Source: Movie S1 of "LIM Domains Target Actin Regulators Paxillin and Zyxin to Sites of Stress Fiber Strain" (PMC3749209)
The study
The authors film living mouse fibroblasts to study actin stress fibres, the contractile bundles that carry tension in the cell. They look at short stretches of fibre that undergo spontaneous mechanical strain, and ask what the adaptor proteins paxillin and zyxin do there.

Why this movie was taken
It is part of the basic description of paxillin on stress fibres. Fibroblasts (no mutation is mentioned for this experiment) express paxillin-mApple and Lifeact-GFP, which marks filamentous actin. They sit on fibronectin-coated glass and are not stretched or otherwise disturbed. The movie is a small crop in greyscale with two strips; going by the order of the labels at right, the upper strip is paxillin and the lower strip actin in the same region. Brighter means more of that fluorescent marker. Spinning disk confocal, one frame every 10 s; the printed clock (min:s) runs from 00:00 to 08:20. No scale bar is visible in the frames supplied.

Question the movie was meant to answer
How do the paxillin and actin signals along this region behave over time, and is there any relation between them in place or timing?

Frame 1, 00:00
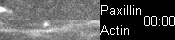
The fibroblast carries tension through stress fibres, bundles of actin filaments crosslinked by alpha-actinin and pulled on by myosin II. At their ends they usually couple through focal adhesions to integrins bound to fibronectin. Paxillin is a scaffold of those adhesions; its LIM domains help target it there. Work on other stress fibres shows that a bundle can weaken locally, so that myosin in the neighbouring stretches pulls the weak site longer and thinner, and that zyxin gathers at such sites and promotes repair. With nothing applied from outside, this movie asks whether paxillin also leaves its usual address for the fibre, and whether it does so where and when the actin changes.

At the start, the fibre seems intact: Lifeact marks a continuous, slightly bowed bundle, uneven in intensity but without an obvious gap, with fainter actin beside it. Paxillin is concentrated in one bright, tapering patch at one end of the region, probably a focal adhesion, and along the rest of the fibre it does not rise above the diffuse, noisy cytoplasmic level. A compact actin spot lies just beside the bundle with no matching paxillin; it may be a small actin patch, perhaps endocytic, rather than part of the fibre. A single frame cannot show how much tension the fibre bears.

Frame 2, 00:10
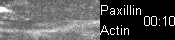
The stress fibre is still continuous, but it is probably not at rest. Lifeact's uneven pattern along the inner part of the bundle has shifted away from the adhesion by about 2 to 3% of the length in view, while the adhesion has not been carried along with it. That is what would be seen if myosin further inside the cell were drawing the fibre inward against its anchor, although one interval is little evidence. No gap has opened, and paxillin shows no clear rise on this fibre.

The compact actin spot beside the bundle is gone, so it was not a stable part of the fibre. Its loss within one frame interval fits a short-lived actin patch, since actin bursts at endocytic sites in other mammalian cells last roughly tens of seconds. An actin-coated vesicle that moved away or left the thin confocal section would look the same.

Paxillin is slightly higher on both flanks of the main fibre, with a small bright speck on the deeper side. This could be the first binding to neighbouring fibres, or flicker; it must persist before it counts as recruitment.

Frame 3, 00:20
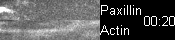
The stress fibre is being drawn out slowly without having failed. Lifeact follows the same unbroken, gently bent course, yet its bright and dim marks have slid inward again, by about 2% of the length in view per 10 s since the start, while the adhesion body stays put. The stretch between adhesion and inner bundle must therefore be lengthening, probably because myosin pull slightly exceeds the resistance there. A shallow dim mark just inward of the adhesion moves with it and may be the weak site.

Paxillin is still at background on the main fibre apart from the adhesion, whose tapered tip reaches slightly farther inward. A faint paxillin haze has persisted along the neighbouring course nearer the free edge, so weak loading may be starting there first. Next to the adhesion, the cell's free edge is just beginning to come into view, so edge retraction is also starting. These first 20 s are an early stage of strain more than a resting baseline.

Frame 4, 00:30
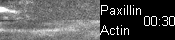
Paxillin now reaches inward from the adhesion along the stress fibre. Its tip, only slightly longer at 00:20, has become a thin, bright spike in line with the Lifeact bundle. Paxillin is probably binding where the fibre inserts, as adhesions elsewhere lengthen along the direction of pull. It could equally be starting to load onto the strained fibre itself; the adhesion's outer end lies outside the crop, so growth, sliding and fibre loading cannot yet be separated.

The fibre keeps lengthening: Lifeact's marks along the inner bundle slide another step away from the adhesion, and the shallow dim stretch just inward of the spike slides with them. The upward-bending stretch farther in looks softer in this frame, but that change is within frame-to-frame noise. The faint paxillin haze on the neighbouring fibre persists, and the free edge beside the adhesion moves slightly farther in, so the disturbance already involves more than one fibre.

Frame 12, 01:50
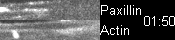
The stress fibre is yielding next to the adhesion, and paxillin is loading onto the stretch that is drawn out. Lifeact's bright inner bundle slides away at about 3% of the visible length per 10 s, fastest from about 00:30 to 01:30, and roughly doubles its distance from the adhesion. Only a faint actin trace remains between. Myosin in the intact part is probably doing the pulling, though filament loss may also dim the gap.

Paxillin fills that gap as a beaded streak spreading inward behind the retreating actin. At most positions along the gap, Lifeact falls first and paxillin rises about 10 to 30 s later, as expected if stretching exposes binding sites; beside the adhesion, paxillin rises as early as actin falls or earlier. A dimmer stretch separates streak from adhesion, favouring fibre loading over simple adhesion growth.

Two neighbouring fibres also take up paxillin, one nearer the free edge, which began faintly before the main fibre, and a weaker one deeper inside. The free edge has moved into view along the outer fibre. At 01:50 a compact actin spot appears beside the bundle, close to a small paxillin speck already present; it may be a patch or vesicle, and any link between them is uncertain.

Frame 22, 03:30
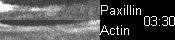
The drawn-out stretch of stress fibre is regaining actin while paxillin stays on it. Lifeact, a faint trace there at 01:50, now marks a nearly continuous band joining adhesion and inner bundle, but only about two-thirds as strong as at the start. Paxillin has broken into patches and hazes at its inner end without an appreciable overall loss, and its inner end has followed the retreating actin. Sliding of the inner bundle has slowed from about 2% of the visible length per 10 s to well under 1%, so resistance is catching up with pull before actin is fully restored.

New filaments and crosslinkers could be filling the gap. An actin-rich mark beside the adhesion has also slid inward while the adhesion tip moved little, so some fibre is probably fed out from the adhesion end. The free edge sweeps inward, most of all between 02:00 and 03:00, deepening into a smooth concave arc and carrying the outer fibre with its paxillin against the main one. Merging therefore contributes as well.

The adhesion enlarges toward the free edge, perhaps reinforced under pull, joined by the outer fibre's adhesion, or carried into view. The compact actin spot faded by about 02:30, so it was transient.

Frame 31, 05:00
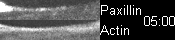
The fibre's weakened stretch has been rebuilt along the cell's retracting edge while most of its paxillin remains. Lifeact there passes its starting strength at about 04:00 and keeps rising. The free edge bows further inward, though more slowly, and farther along the fibre the two Lifeact strands have become a single narrow, bright band. Lateral merging therefore probably supplies some of the recovered actin, with new filaments contributing. Right beside the adhesion the two strands are still distinguishable.

Paxillin persists as a thin, beaded line on that bundle. Its inner haze has narrowed into line with the edge, and its brightest segment creeps inward while the adhesion's tip stays almost still. That stretch of fibre may therefore still be lengthening slowly under myosin pull, with actin added fast enough to stay continuous; paxillin exchange along the fibre could mimic this.

The innermost part of the line overlaps the stretch where Lifeact remains weaker, so residual paxillin could mark incomplete repair. Paxillin also lies on actin-rich parts, so the two signals are not simply opposite.

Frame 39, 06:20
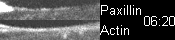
The stress fibre seems to be settling back into mechanical balance while paxillin slowly leaves it. The free edge has hardly bowed further since 05:00 and Lifeact's marks along the fibre scarcely slide, so inward pull and resistance along the bundle are probably close to matched. Paxillin's brightest segment has dimmed toward the rest of the beaded line, with little change in the surrounding cytoplasm, so bleaching alone is an unlikely cause. The segment has crept only slightly further inward, so any remaining extension is small.

Lifeact is still gaining along the rebuilt stretch and is now more even, the weaker inner part being less distinct. The inner bundle has not dimmed in exchange, so continued assembly or compaction of the merged strands fits better than actin simply redistributing from it. Paxillin persists where actin is continuous, so its release lags behind actin recovery.

From 05:50 a short actin strand or patch stands beside the inner fibre without matching paxillin. It may be a side bundle or local assembly at a membrane or vesicle. Beside the adhesion, two Lifeact strands remain distinct.

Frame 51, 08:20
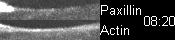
The stress fibre is once more a continuous bundle, and paxillin is leaving it without having cleared. Lifeact runs unbroken along the cell's concave free edge, stronger through the middle than before the fibre thinned, partly because fibres merged there. Paxillin's beaded line has lost its distinct bright segment and falls to roughly half its earlier plateau. Bleaching alone would not explain this, since the cytoplasmic level hardly changes over the same two minutes. Restored filaments and crosslinks probably share the load and remove the strained binding sites, but tension was not measured.

The edge sits only slightly further inward and is nearly steady from 07:50 to 08:20, supporting mechanical balance. At 06:30 a compact, intense actin burst appears on the inner bundle, without matching paxillin, and fades within about 30 s. The bundle stays continuous through it, so it looks like a brief local patch or vesicle more than another strain event. The short actin strand fades at about the same time, and another small spot deeper inside comes and goes between 07:10 and 07:30. Beside the adhesion two actin strands are still distinguishable.

Overall, paxillin follows actin thinning along most of the strained stretch by tens of seconds, and outlasts actin's return by minutes.

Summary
Myosin pulls along the stress fibre against its crosslinks and the presumed adhesion at one end, so a weak stretch can be drawn out by its neighbours. Such drawing out is visible here: from the first frames Lifeact's marks slide away from a nearly fixed adhesion by about 2% of the length in view per 10 s, rising to about 3% between 00:30 and 01:30. The stretch beside the adhesion thins to a faint actin trace, and from about 00:30 paxillin spreads inward into it as a beaded streak. Two neighbouring fibres take up paxillin too, the outer one faintly from 00:10 to 00:20. The free edge comes into view at 00:20 and sweeps in fastest between 02:00 and 03:00, pressing the outer fibre onto the main one. Sliding slows to well under 1% per 10 s by about 03:00. Lifeact is at about two-thirds of its starting strength at 03:30, passes it at about 04:00 and ends nearly twice as strong, helped by merging and probably by new filaments. Paxillin stays high until about 05:00 and falls to roughly half by 08:20. Myosin and tension were not measured.

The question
Largely, for this one event. Place: the paxillin streak lies where Lifeact thinned, apart from the adhesion, on a fibre that had actin and almost no paxillin at the start. Timing: at most positions along the gap Lifeact falls first and paxillin rises about 10 to 30 s later, close to the frame interval; beside the adhesion the order is not clear or is reversed, because paxillin extends from the adhesion early. Paxillin then persists for minutes after actin returns, so the signals are not simple inverses. Stretch followed by paxillin binding fits, as does other work in which paxillin gathers transiently at mechanically damaged fibres and its LIM domains suffice for this [PMC3711034], but order is not cause. Part of paxillin's slow decline may be bleaching, since cytoplasmic paxillin also falls over the whole movie, though hardly after 05:00. The merging fibres blur how much actin was newly made.

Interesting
1. Several parallel fibres yield together, and the free edge begins to move as they do. Edge retraction starts before the main fibre's paxillin rises, so it did not simply follow from that loading; failure of the outer fibre may have released the edge, or a shared pull may have strained all of them. Laser-cutting one fibre while imaging the edge, paxillin and zyxin would test this.

2. The adhesion enlarges toward the free edge, mostly between 02:20 and 03:20, as sliding slows, and stays large. Its paxillin is saturated, so brightening cannot be judged. It may strengthen under load, join the outer fibre's adhesion, or slide into the crop. A wider, unsaturated field with traction force microscopy would separate these.

3. An actin mark beside the adhesion and paxillin's brightest segment both move inward while the adhesion's tip hardly moves. Fibre may be fed out from the adhesion end, so the gap would be filled partly by supply and not only by repair in place. Confidence is moderate for the movement, low for its cause. In reconstituted bundles and cells, actin returns first in the core of zyxin-marked strain sites [PMC11118565]; photoactivated actin marks would show which applies here.

